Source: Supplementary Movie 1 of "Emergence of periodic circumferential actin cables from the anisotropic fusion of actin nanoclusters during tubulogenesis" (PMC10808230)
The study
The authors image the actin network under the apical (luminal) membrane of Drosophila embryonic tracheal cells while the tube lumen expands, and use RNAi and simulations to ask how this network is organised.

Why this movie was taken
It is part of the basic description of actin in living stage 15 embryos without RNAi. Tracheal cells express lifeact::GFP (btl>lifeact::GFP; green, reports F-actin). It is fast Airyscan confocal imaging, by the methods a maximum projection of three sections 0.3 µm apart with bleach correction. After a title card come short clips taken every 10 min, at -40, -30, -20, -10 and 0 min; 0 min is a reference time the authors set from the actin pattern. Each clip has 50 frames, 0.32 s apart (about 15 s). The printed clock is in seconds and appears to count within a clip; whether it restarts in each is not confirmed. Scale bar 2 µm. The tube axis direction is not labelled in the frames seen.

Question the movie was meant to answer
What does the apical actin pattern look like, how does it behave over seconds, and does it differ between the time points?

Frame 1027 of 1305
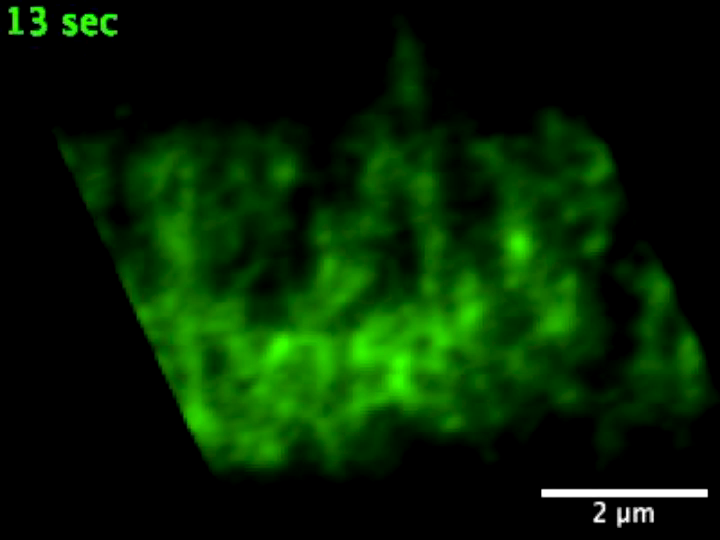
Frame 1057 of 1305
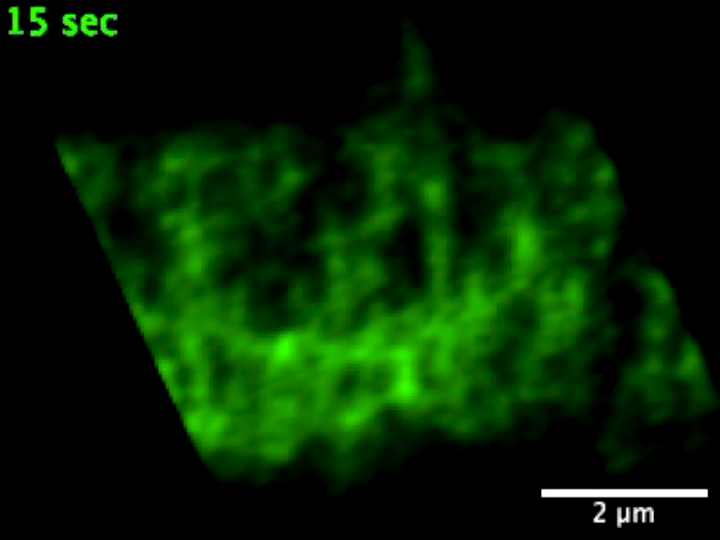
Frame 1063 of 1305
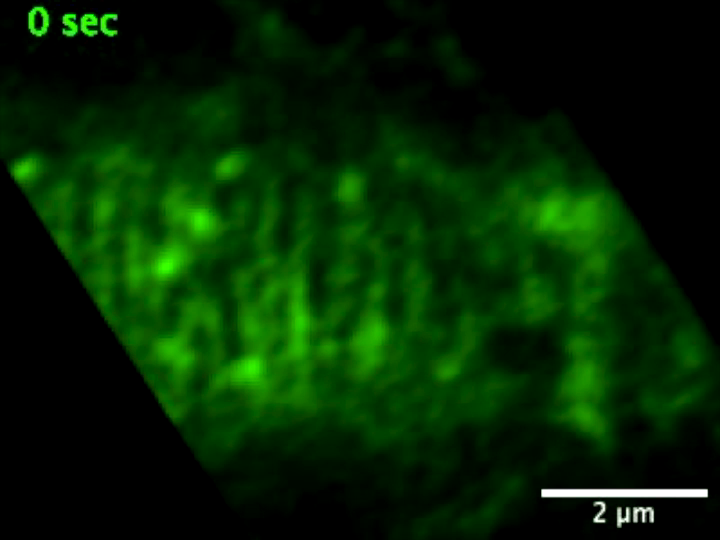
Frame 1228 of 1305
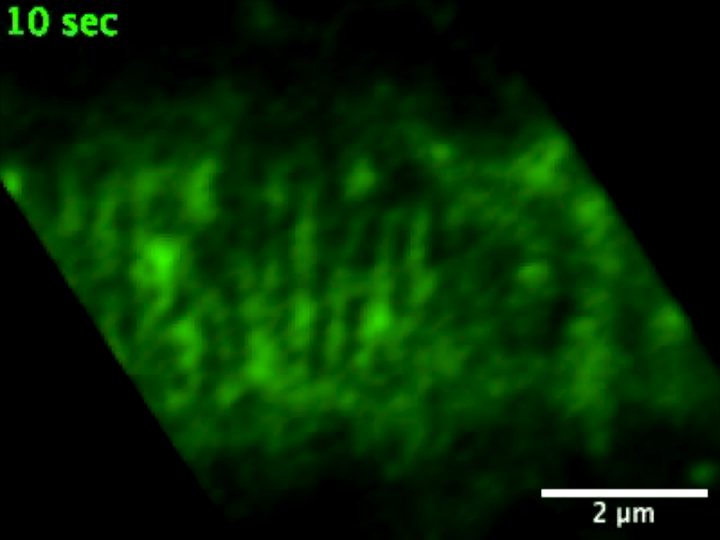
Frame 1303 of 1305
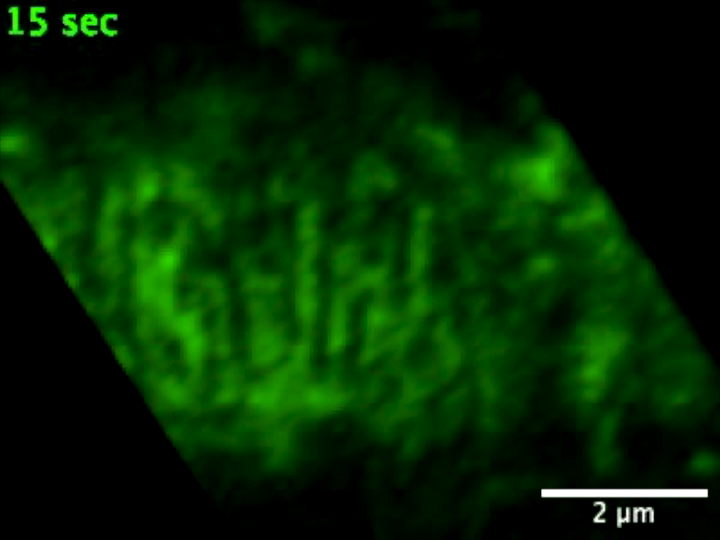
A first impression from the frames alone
Line positions persist while the actin inside them is rearranged. Seen: neighbouring lines keep their direction and roughly 0.45-0.5 µm spacing for 15 s, while beads shift, cores fade and segments reconnect. My earlier measurement gave a correlation of 0.81 for the profile across the lines after about 13 s, but only 0.53 for the full two-dimensional pattern. Inference: a slower template, such as a crosslinked core, membrane pattern or apical matrix, may hold the register while filaments exchange. Averaging along the lines reduces noise, so part of the contrast is expected from the analysis alone.

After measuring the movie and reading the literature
Actin lines hold position while their brightness flickers
In one fly airway field, four of four tracked actin lines stayed in place for 15 seconds while the brightness along them fluctuated, and the fluctuation is mostly what a steady pattern plus unrelated flicker would give, so a hidden template holding the lines is untested.

As the fly trachea widens, actin under its luminal membrane gathers into parallel circumferential lines. The first reader saw that at 0 min the lines keep their places while beads inside them change, and suggested a slower template. The tests that would decide this, photobleaching, matrix or membrane markers and a second embryo, are not in the material, so the mechanism is untested.

Positional stability is real in the one field available. Four of four tracked central lines wander by 0.007-0.016 µm (SD) over 15 s, against spacing near 0.45 µm; the same tracker follows a drifting clip. Movie 3 is a crop of the same field starting at clip frame 34; it extends the record, with line-profile correlation 0.77 after 28.8 s, but is no second sample.

The change within lines is also real, though smaller than it looks. Correlation of the 2D pattern falls from 0.84 to 0.54 in about 13 s, the line profile only from 0.94 to 0.87. Shuffled residuals do not decay. Yet over half of the residual variance disappears within one frame, so much beading is noise or too fast to resolve.

The contrast between the two correlations is mostly expected. A static mean with displaced residuals reproduces it in 3 of 5 regions; in 2 of 5 the observed gap is larger (0.18 v 0.13, 0.27 v 0.22), which along-line motion or a template could explain. The -30 min clip without lines shows a gap of 0.30. At 0 min, persistent power is concentrated across the lines (513 v 20-38) and fluctuations are nearly isotropic. Persistence itself is not unique to lines: some weak oblique sectors at 0 min and other directions at -30 and -20 min also persist.

Do dimmed segments refill in register more than chance? No: 12 dim-and-return episodes against 10 [3-18] in the null, with equal dim fraction, 0.041. One of five lines never dims below its flanks, two almost never, two for 8-12% of samples. Residual actin could therefore hold the register, which is inference. Focus change may add to the decay, since Movie 3 dims midway.

The source paper already describes a steady periodic pattern with 'dynamic local shape changes', unstable cables, fusion duration by angle and matrix feedback; a reviewer noted cables breaking and reappearing. PMC4764556 shows chitin maintains but does not initiate the rings. Only the numbers are additional.

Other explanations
1. Steady-state nanocluster fusion and fission with along-line motion (authors' account), about 50% as a contributor. For: Fig. 2b, Fig. 3e control, Fig. 5a-c. Motion along lines would change beads without moving lines and could explain the small excess over the null (inference). Against: their durations (mostly ≤2 frames, from binarised images) overlap the one-frame noise seen here (inference).
2. Slow template (matrix, membrane, crosslinked core) holding register while actin exchanges, about 12%. For: positions last; the gap exceeds the null in 2 of 5 regions; kkv mutant bundles form then collapse (PMC4764556). Against: in-register refilling is no more frequent than the null; no turnover or marker data; taenidia not yet visible at early stage 16 in that paper.
3. Pure noise or averaging, about 5% for the whole effect. For: gives the lag-1 offset and much of the beading. Against: shuffled data do not decay with lag.
4. Focus change or deformation causing the 2D decay, about 25% as a substantial part. For: Movie 3 dims from 96 to 34 and recovers; drift about 10 px along the lines. Against: local block matching of the middle array raises correlation by 0-0.04; this does not test focus.

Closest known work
PMC10808230 (source, opened) is nearest: same observation in words, steady periodic pattern with dynamic local changes. Left as additional: only the numbers for line-position stability and the null for the correlation gap, from one field. PMC4764556 (passages opened): actin rings precede taenidia, lie in frame with them, and collapse in chitin-deficient kkv mutants; 5 min imaging, no seconds-scale register or turnover. PMC9401183 (passages opened): C. elegans actin bundles pattern the provisional matrix, actin upstream; different system. PMC5158027 (not opened, abstract opening only): FRAP of Tpm3.1 on actin bundles, a lead only.

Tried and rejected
1D/2D gap as evidence of a template: rejected as mostly expected, though 2 of 5 regions exceed the null. Movie 3 as a second sample: rejected, same field. My first draft said three of five lines never dim; the exact count is one of five. Directional persistence as unique to 0 min: rejected; at -20 min across-line modes keep 0.73 and one oblique sector 0.96, at -30 min modes at right angles keep 0.72, and in registered Movie 2 0.67 at 12.8 s. Movie 2/3 correlation first gave NaN from a blank last frame, repeated in a check. Drift estimates disagreed between methods. In Movie 3, 2 of 5 tracks failed; the other 3 range over 0.11-0.14 µm unregistered. The left line group registers poorly and the -10 min registration is imperfect; neither is given weight.

